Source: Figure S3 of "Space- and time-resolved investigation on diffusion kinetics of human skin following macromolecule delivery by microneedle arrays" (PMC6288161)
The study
The authors press a Nanopatch, a dense array of silicon microprojections coated with rhodamine-labelled dextran (70, 500 or 2000 kDa), into excised human abdominal skin for 2 minutes, remove it, and image the skin by multiphoton microscopy.

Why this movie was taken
It is one of four showing representative stacks over depth and time. The caption does not say which dextran size or skin preparation S3 shows; 2000 kDa is possible from the file order, but unsure. It is a single-panel 3D reconstruction made in Imaris, with a bounding box and grid. Red is most likely the rhodamine dextran channel (550–670 nm). In the study, fields were 500 × 500 µm with 5 µm depth steps, imaged about every 2 min for 30 min, starting about 5 min after application. The printed clock reads zero in both the first and last frames supplied, so frame times are uncertain; a bar is labelled Time.

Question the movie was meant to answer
Where is the labelled dextran in the skin, and does its distribution change with time and depth?

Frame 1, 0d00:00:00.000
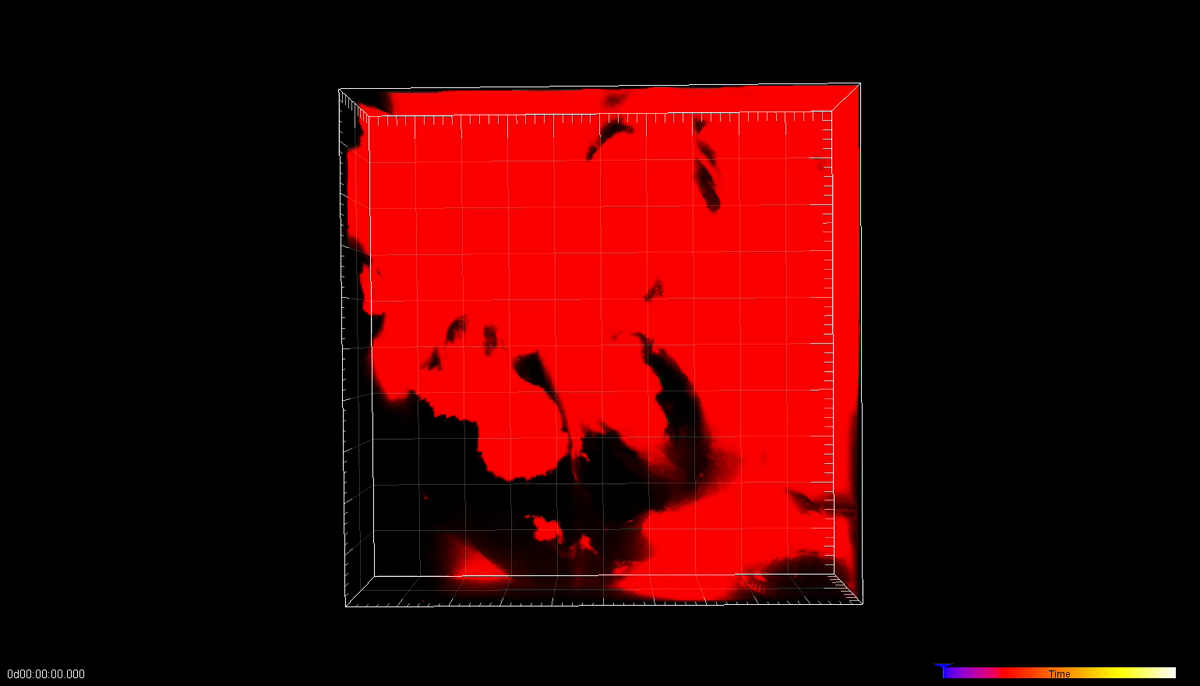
Excised human skin is a layered barrier. Dead, lipid-sealed corneocytes of the stratum corneum cover the living keratinocytes of the viable epidermis, and the collagen-rich dermis lies beneath. Intact stratum corneum strongly limits molecules above about 500 Da (PMC11124840), so the Nanopatch projections breach it mechanically and let their coating dissolve into the wet tissue below. From there dextran should spread mainly by diffusion through the narrow, tortuous spaces between cells and, if it reaches the dermis, through the matrix. Larger chains are expected to move more slowly, and with no blood or lymph flow in excised tissue, little can be carried away. The experiment asks how far and how fast that spread goes.

At this first time point, probably minutes after patch removal, rhodamine-dextran already occupies most of the field as a near-continuous sheet rather than separate puncture columns. The companion view of the same field, probably tissue autofluorescence, shows dark puncture holes 90–100 µm apart beneath that sheet, close to the 100 µm pitch of a published 10,000 per cm² Nanopatch (PMC5626768). Dextran therefore lies over the holes and the skin between them, as merged deposits or coating left on the surface. The saturated display hides concentration differences within the sheet. Most of the large signal-poor area still contains tissue signal in the companion view, so it is poorly labelled skin, perhaps folds the coating missed; only its extreme edge lacks both signals. A graded border alone does not demonstrate diffusion.

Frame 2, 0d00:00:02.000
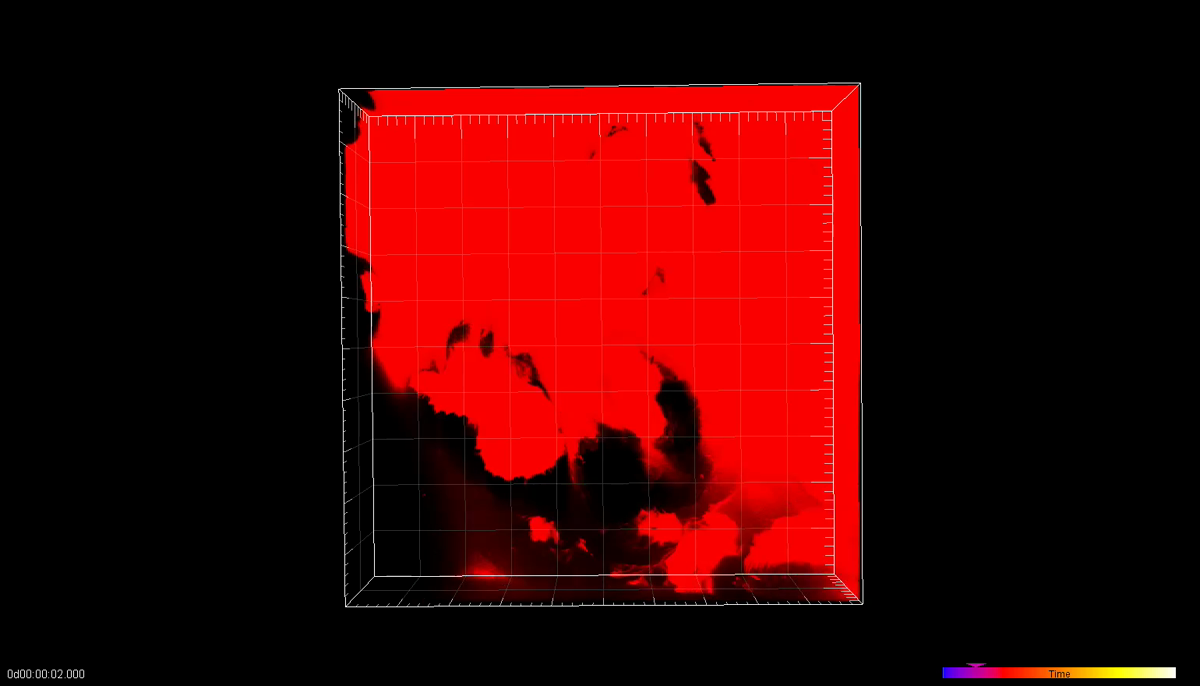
The dextran distribution is being rearranged in both directions, so simple outward diffusion cannot explain the whole change. The printed clock skips one stack, so this step probably covers about 4 minutes. Across the upper sheet, gaps narrow: the arc nearly fills, the wedge beside the scalloped lobe loses over half of its dark area, and the tip of the crescent shortens. Below the scalloped lobe a bright deposit dims by roughly half while a faint haze appears over the dark area beside it, as expected if dissolved dextran is spreading locally.

Near the lower right, the continuous sheet gives way to sharp-edged lobes separated by dimmer channels, while the adjacent side of the volume fills with signal. The unsaturated companion view shows these lobes already present at the start within a brighter haze, so they are probably fixed deposits uncovered as the haze thins, rather than new surface carried into view. Changes span roughly 50–100 µm, a long way for a large dextran to diffuse through tissue in 4 minutes, though movement in fluid-filled furrows could be faster.

The skin is moving too: in the companion tissue view several punctures narrow, and a Y-shaped furrow under the right of the sheet loses most of its open area. Relaxation or swelling after patch removal probably squeezes and shifts the labelled surface. The main scalloped border moves only a few micrometres at most.

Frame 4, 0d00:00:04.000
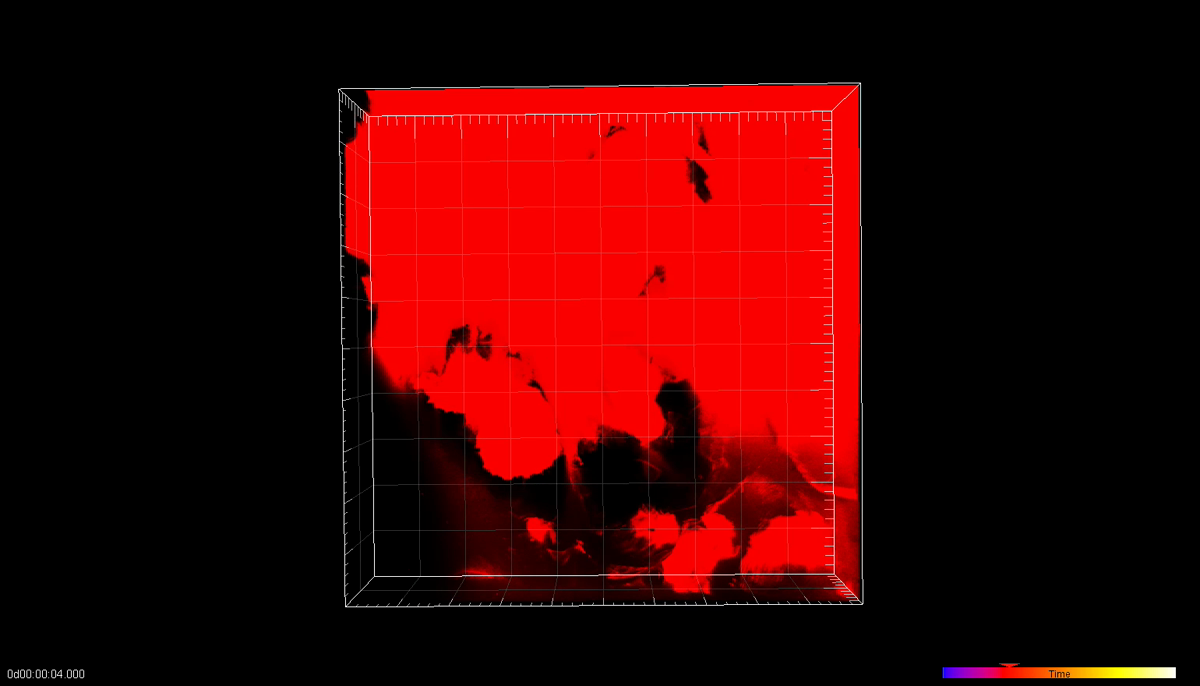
Dextran signal is being lost from a patch about 150 µm wide near the lower right, while the sharp-edged lobes beside it stay bright and shift only 3–5 µm. The loss advances up to about 70 µm upward through the sheet and exposes curved, fold-like bands, probably the walls of a skin furrow or sheets of corneocytes holding dextran. The lobes may be retained coating, with the fading signal a thinner pool of dissolved dextran.

The companion tissue view makes simple sinking of the skin out of the imaged volume less likely: tissue signal rises across the same patch, and the Y-shaped furrow just above it closes. Swelling or relaxing skin may be closing gaps and displacing the pool, or moving in depth so that less-labelled tissue replaces the labelled surface. Bleaching fits poorly with so local a loss, and in the unsaturated companion view bright areas elsewhere change by only about 1–3%.

Elsewhere the pattern is mixed. The crescent's tip keeps shortening and the wedge beside the scalloped lobe keeps filling, but the small wedge above the crescent and the gaps above the lobe darken again. The side of the volume that had filled now dims at its lower end. Such mixed gains and losses suit deforming skin better than steady inward diffusion.

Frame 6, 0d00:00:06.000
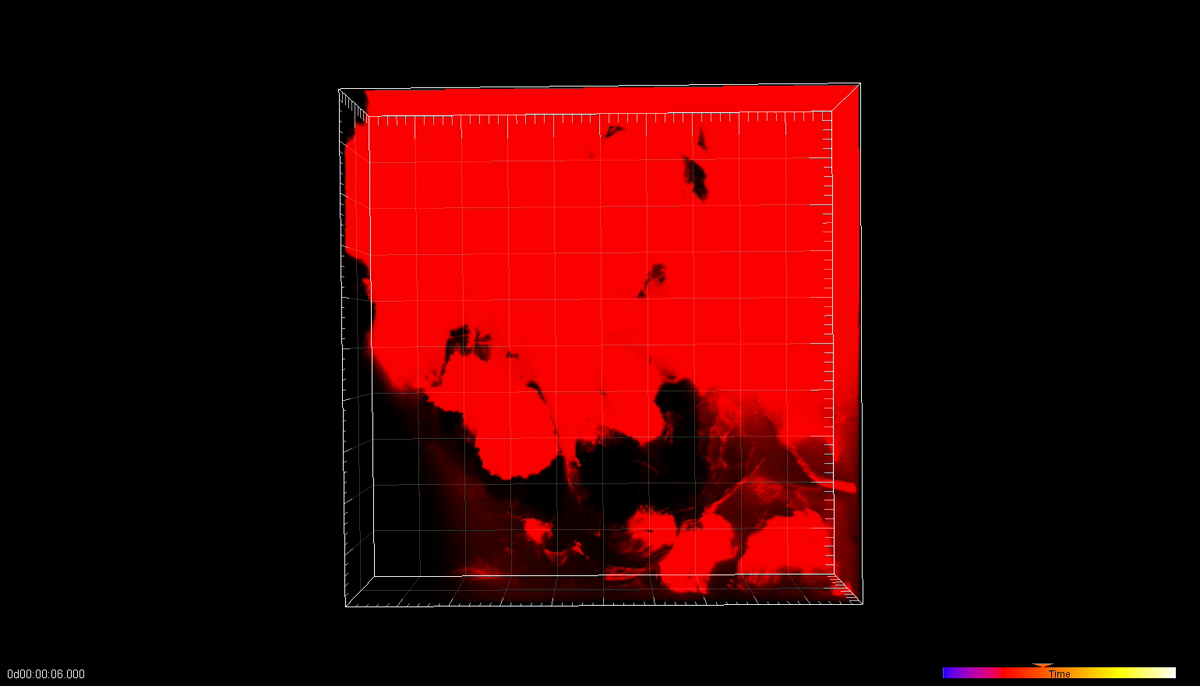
The diffuse dextran near the lower right keeps thinning, and the loss spreads in the same direction as before. Its margin climbs roughly 20–40 µm further into the sheet beside the blunt dark gap, and signal on the adjacent side of the volume falls too. As the haze clears, the fine bands emerge and the neighbouring lobes stay bright. The oblique strand sharpens while shifting about 5 µm. That favours a dissolved pool being diluted or displaced from over labelled tissue, rather than a large sideways movement.

In the companion tissue view, autofluorescence continues to rise where dextran is being lost. This supports swelling or relaxing tissue occupying the space, and argues against skin simply sinking out of the stack.

The advancing margin need not be a moving front: in a saturated display, gradual dimming appears first where dextran is only just above the ceiling. Gaps above the scalloped lobe also widen slightly, but bright areas in the unsaturated companion view change by only about 1%, so general bleaching contributes little. The faint haze below the scalloped lobe stays level, so no further spread of dextran is evident in this step.

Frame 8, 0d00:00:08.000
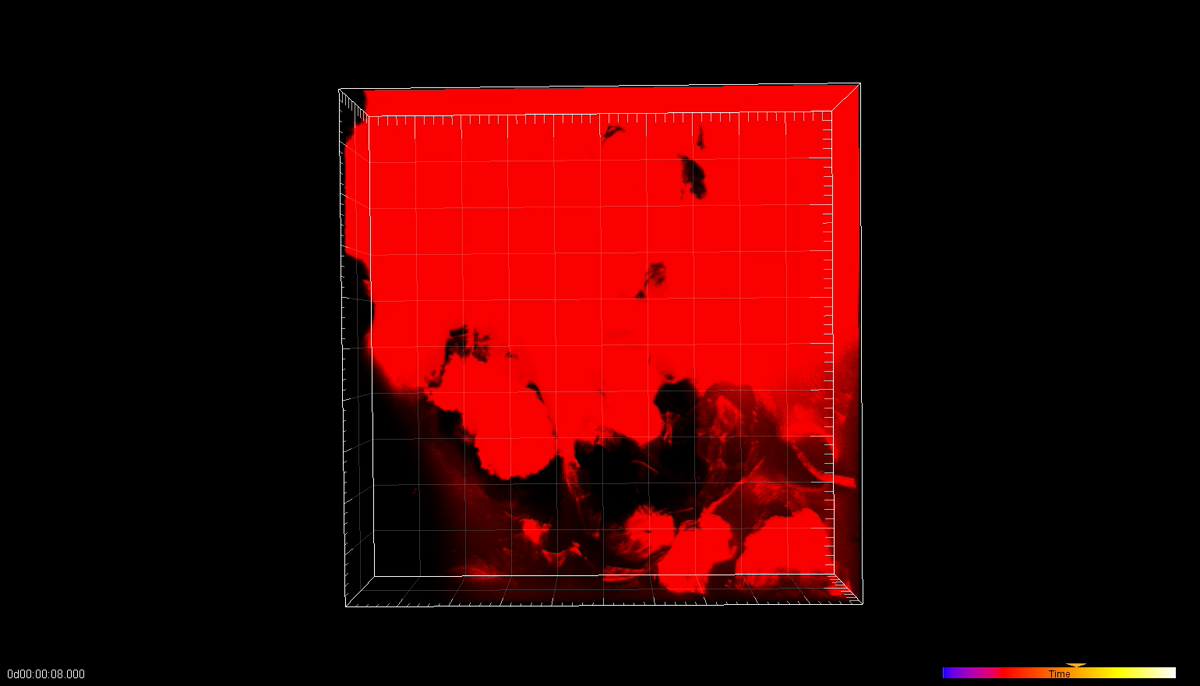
Dextran signal keeps falling in the lower-right region, but the loss now moves mainly toward the field edge. Beside the blunt dark gap its margin almost stalls, and an arched band of labelled tissue emerges there. Toward the edge, the once-continuous sheet becomes graded and mottled, and dimming climbs roughly 45–50 µm along the adjacent side of the volume.

The arch is probably the rim of a fold or furrow. A dissolved pool draining or diluting within that relief would leave dextran held on its walls. Companion tissue signal still rises beneath the fading sheet, so skin filling or displacing that pool remains plausible and simple sinking less so. The oblique strand creeps about 6 µm and the lobes about 2 µm, a slow local deformation rather than a slide of the sample. The upper gaps hardly change, so general bleaching cannot be the main cause.

Below the scalloped lobe the haze begins to brighten again, by roughly a tenth to a fifth, the first renewed gain there since the early rearrangement.

The time bar implies about 15 stacks, so these two-second steps probably represent about 4 minutes.

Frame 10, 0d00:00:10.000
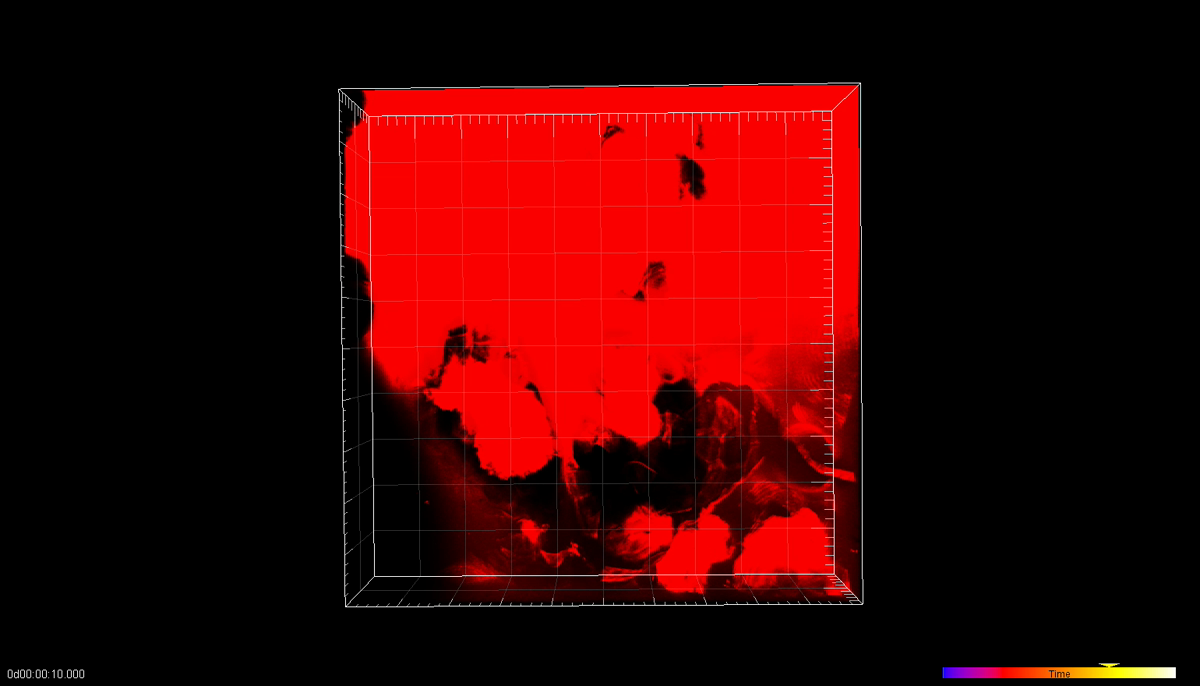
The dextran layer over this folded region keeps thinning, and the loss has resumed toward the middle of the field. Above the arch and the blunt dark gap, a formerly uniform band roughly 30–40 µm deep becomes graded and streaked, while dimming climbs a further 15–20 µm along the adjacent side of the volume. The pause at the margin was probably concentration falling unseen under saturation: the unsaturated companion view shows steady loss from this side of the sheet throughout.

Faint dim patches also appear inside the sheet, separate from the main margin. That fits a broad layer thinning unevenly better than one front sweeping inward. The arch and strands sharpen and the lobes barely change, although the oblique strand creeps another 7 µm or so. Dissolved dextran diluting around labelled folds could explain this. So could tissue moving into the furrow space, because companion tissue signal has generally risen before the dextran fades at the same place.

The deepest dark gaps do not fill, but the haze below the scalloped lobe brightens by about 15–20%. Companion tissue signal there is nearly constant, so this is probably dextran seeping into tissue already present, not tissue entering the field. Its source and depth cannot be judged from this view.

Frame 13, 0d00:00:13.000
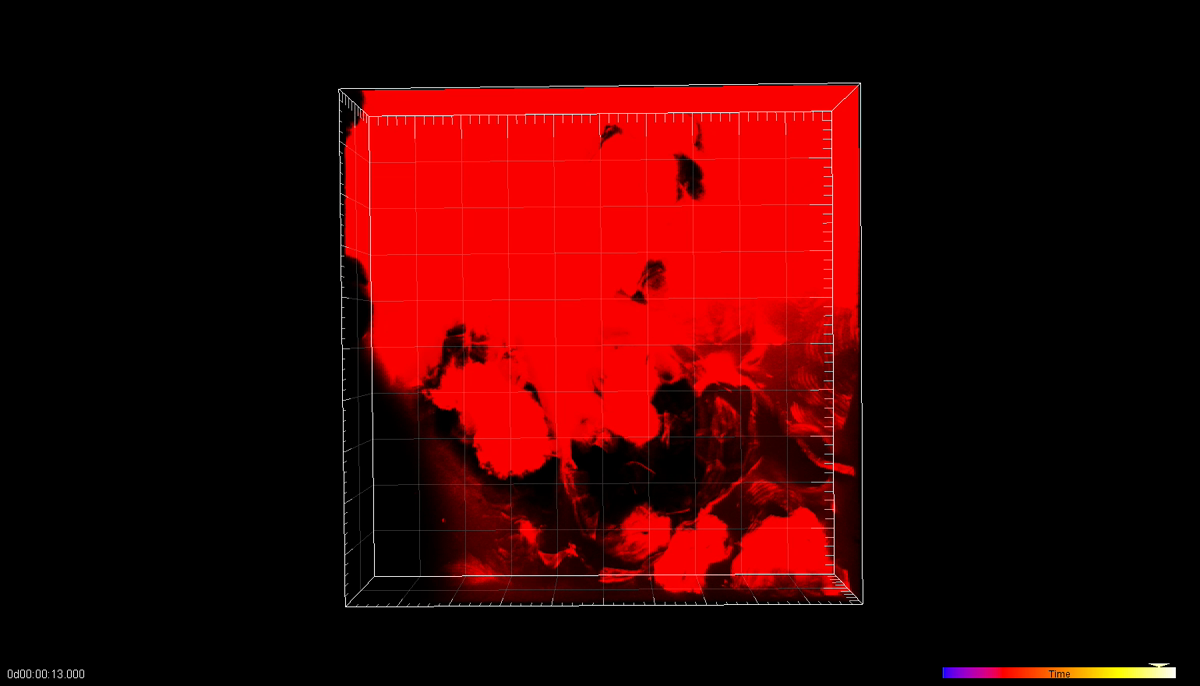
The dextran layer keeps thinning over the folded skin at about the same pace. Its graded margin moves roughly 50 µm farther into the sheet in places, and the faint patches seen there last time have merged into the dimmed zone, which supports uneven thinning under the saturated display. Dimming also climbs along the adjacent side of the volume.

Above the arch, a bright knot persists with strands radiating from it as its surroundings fade. The Y-shaped furrow in the companion tissue view had an arm close to this place before it closed, so the knot is probably dextran trapped in a crease, though a puncture is not excluded. Fine parallel striations appear beside the arch and above the lobes. They could be stacked corneocyte layers holding dextran, but the 5 µm depth steps could also draw such contours on sloping tissue.

The lobes move only 2–3 µm and the oblique strand about 5 µm, so the skin is still deforming slowly. The upper gaps enlarge a little, but the brightest cluster in the unsaturated companion view falls by less than 2%, leaving little room for bleaching.

Dextran now shows a clear gain as well as loss: the haze below the scalloped lobe brightens by about 30% while tissue signal there stays steady. Local diffusion or seepage into poorly labelled skin is the likeliest reading, although the nearby dark gaps remain unfilled.

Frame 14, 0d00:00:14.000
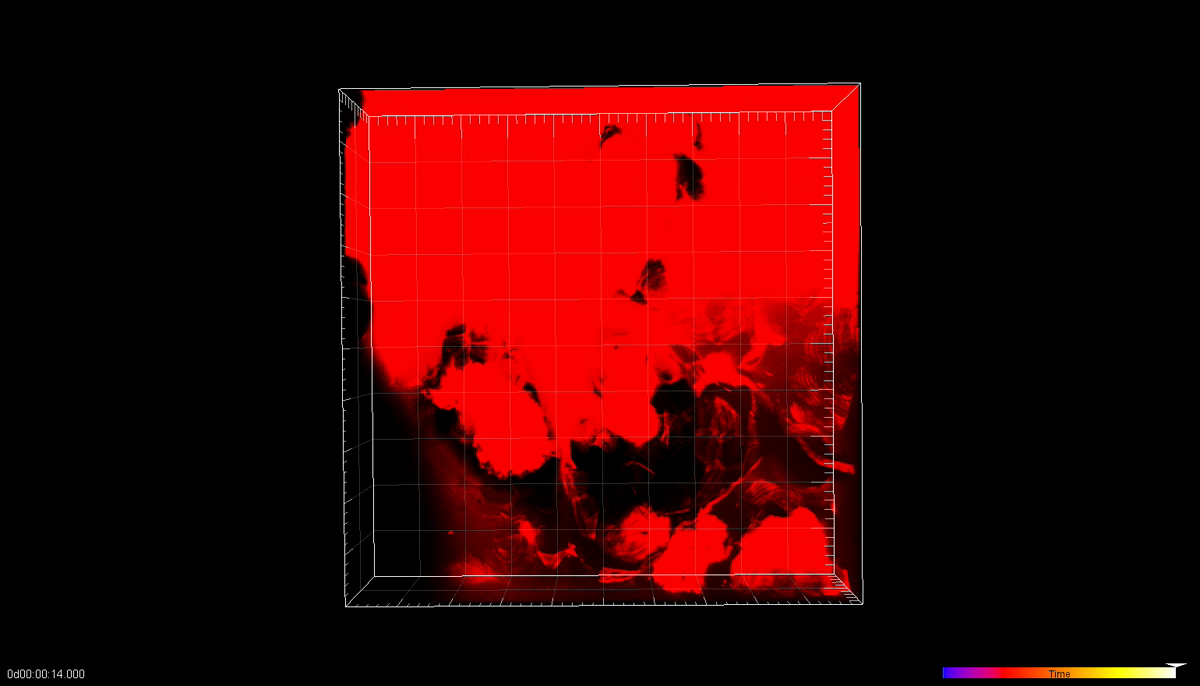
The dextran layer thins only a little more in this last step, probably a single stack interval of about 2 minutes. Most of its graded margin advances roughly 10 µm or less, while the dim patches above the bright knot and a tiny spot inside the sheet become slightly clearer. The unsaturated companion view shows the sheet on this side still fading, at a somewhat smaller loss per stack than mid-series, so the pool may be running down.

The knot, arch, strands and lobes move no more than about 2 µm, so dextran there is probably trapped in creases or bound to tissue and exchanges slowly. The scalloped border is essentially unchanged, but the haze below it brightens by roughly another tenth, so local spread there continues.

Over the whole series, dextran stays in the main sheet, is lost locally from the folded region, exposing labelled structure, and gains gradually in the poorly labelled skin below the scalloped lobe. Companion tissue signal rises where dextran is lost and punctures narrow, which favours swelling or relaxing skin displacing or replacing the labelled layer; dilution or drainage could act alongside it. Bleaching is a minor contributor. This view supports no diffusion rate and cannot show whether dextran moved deeper.

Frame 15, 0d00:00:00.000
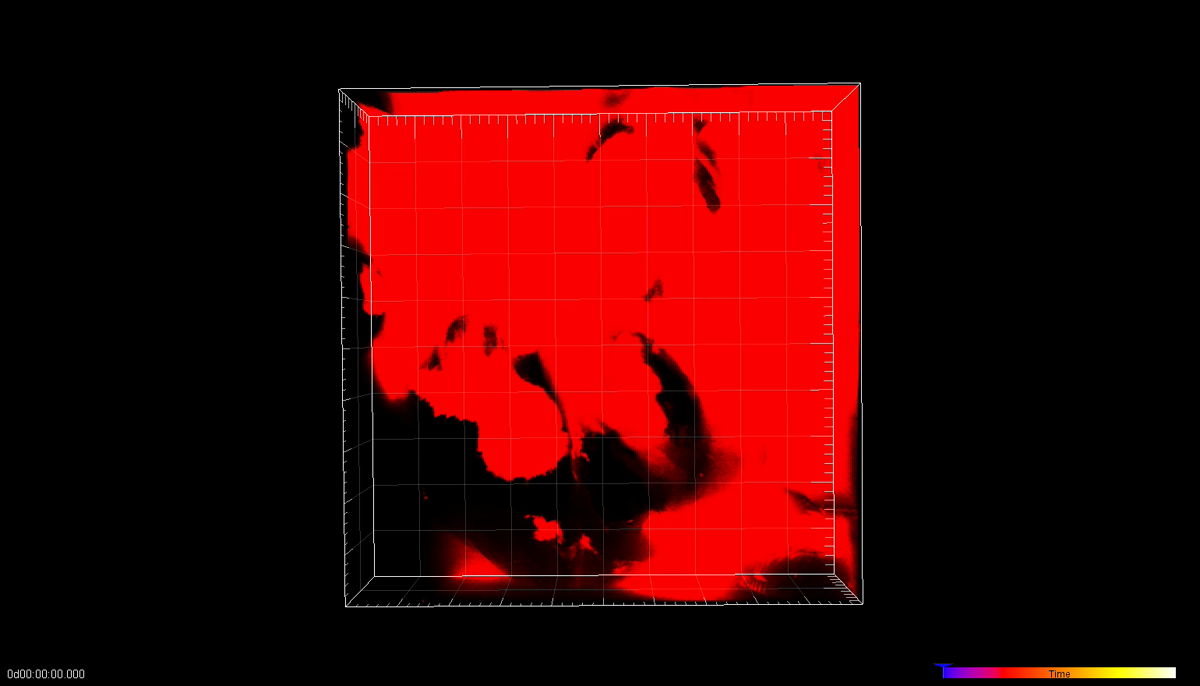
The clock and time marker have returned to the start, so the dextran has not suddenly refilled the folded region; the movie has looped to the first stack. No new biology happens here, but the return allows a direct comparison of start and end.

Over the series, the continuous dextran layer in the lower right gives way to lobes, strands and an arch. Elsewhere signal rises: the upper part of the crescent and much of the wedge beside the scalloped lobe fill, a haze spreads through the dark area below that lobe, and the opposite side of the volume fills near its upper corner.

These gains probably have two causes. The early filling of the upper gaps accompanies movement of the skin: in the companion tissue view the clear punctures are smaller at the end than at the start, and several have nearly or fully closed. The haze instead grows mostly late, where tissue signal is nearly steady, so local diffusion or seepage fits it better. Paired gains and losses, and a bright cluster that holds within about 5% in the unsaturated companion view, argue strongly against bleaching as the main cause. Neither diffusion rate nor deeper delivery can be read from this view.

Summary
Excised human skin normally excludes large dextrans with its stratum corneum; the Nanopatch breaches it so that the coating can dissolve into tissue, where spread should be mainly diffusive. The printed 0–14 s probably represents about 15 stacks over 30 minutes. At 0 s, dextran forms a near-continuous, saturated sheet over punctures 90–100 µm apart, seen in the companion tissue view. By 2 s, the arc and wedge have partly filled, a faint haze lies below the scalloped lobe, and the lower-right sheet has begun giving way to lobes. From 2 to 13 s, signal there falls progressively toward the middle of the field, revealing strands, an arch, a bright knot and striations; 14 s adds little. The haze is level until about 6 s, then roughly doubles in places by 14 s. The final zero is a loop to the start. Punctures and a furrow close, and tissue signal rises before dextran fades at the same places, so swelling or relaxing skin probably displaces or replaces the labelled layer; dilution or drainage may add to this. Simple sinking fits poorly, and bleaching is minor.

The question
The movie answers the question partly. Dextran occupies most of the field throughout, and its distribution clearly changes: compare 0 s with 2 s for the early rearrangement, and 4, 8 and 13 s for the progressive local loss; compare 6 s with 14 s for slow gain below the scalloped lobe. The looped frame confirms the net difference. Depth is not resolved. No tissue layers or skin surface are marked, so penetration into epidermis or dermis cannot be established, nor can a diffusion rate or dextran-size effect be measured. An unsaturated companion view shows that the loss is real and local, but it is also a projection; depth-by-depth intensities corrected for tissue movement would be needed.

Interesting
1. Skin keeps deforming after patch removal. Between 4 and 13 s the upper-right gap, scalloped lobe and lower lobes creep about 5–10 µm in the same general direction, while the oblique strand shifts about 25 µm differently. Companion punctures narrow or vanish. Confidence in the movement is high; viscoelastic recovery, swelling or depth drift could cause it. Fixed beads on skin and holder would separate them.

2. Two dextran pools may coexist. In the unsaturated companion view the lower lobes lose about a third of their signal by 3 s and then nearly level off, while the neighbouring sheet keeps fading to about half. That suggests undissolved or trapped dextran beside a mobile pool. Moderate confidence, because the view is a projection and the bright core of the scalloped lobe fades by about a third. Photobleaching recovery and gentle rinsing would test it.

3. Furrows may act as temporary reservoirs. A Y-shaped gap in the companion tissue view is covered by dextran at 0 s and has closed by 4 s; the dextran over it then thins, leaving a bright knot and strands. Companion lines along some strands suggest creases or corneocyte edges; fibres or stepped depth sampling are alternatives. Low-to-moderate confidence. Collagen second-harmonic imaging, finer depth steps and surface-applied dextran without puncture would test this.

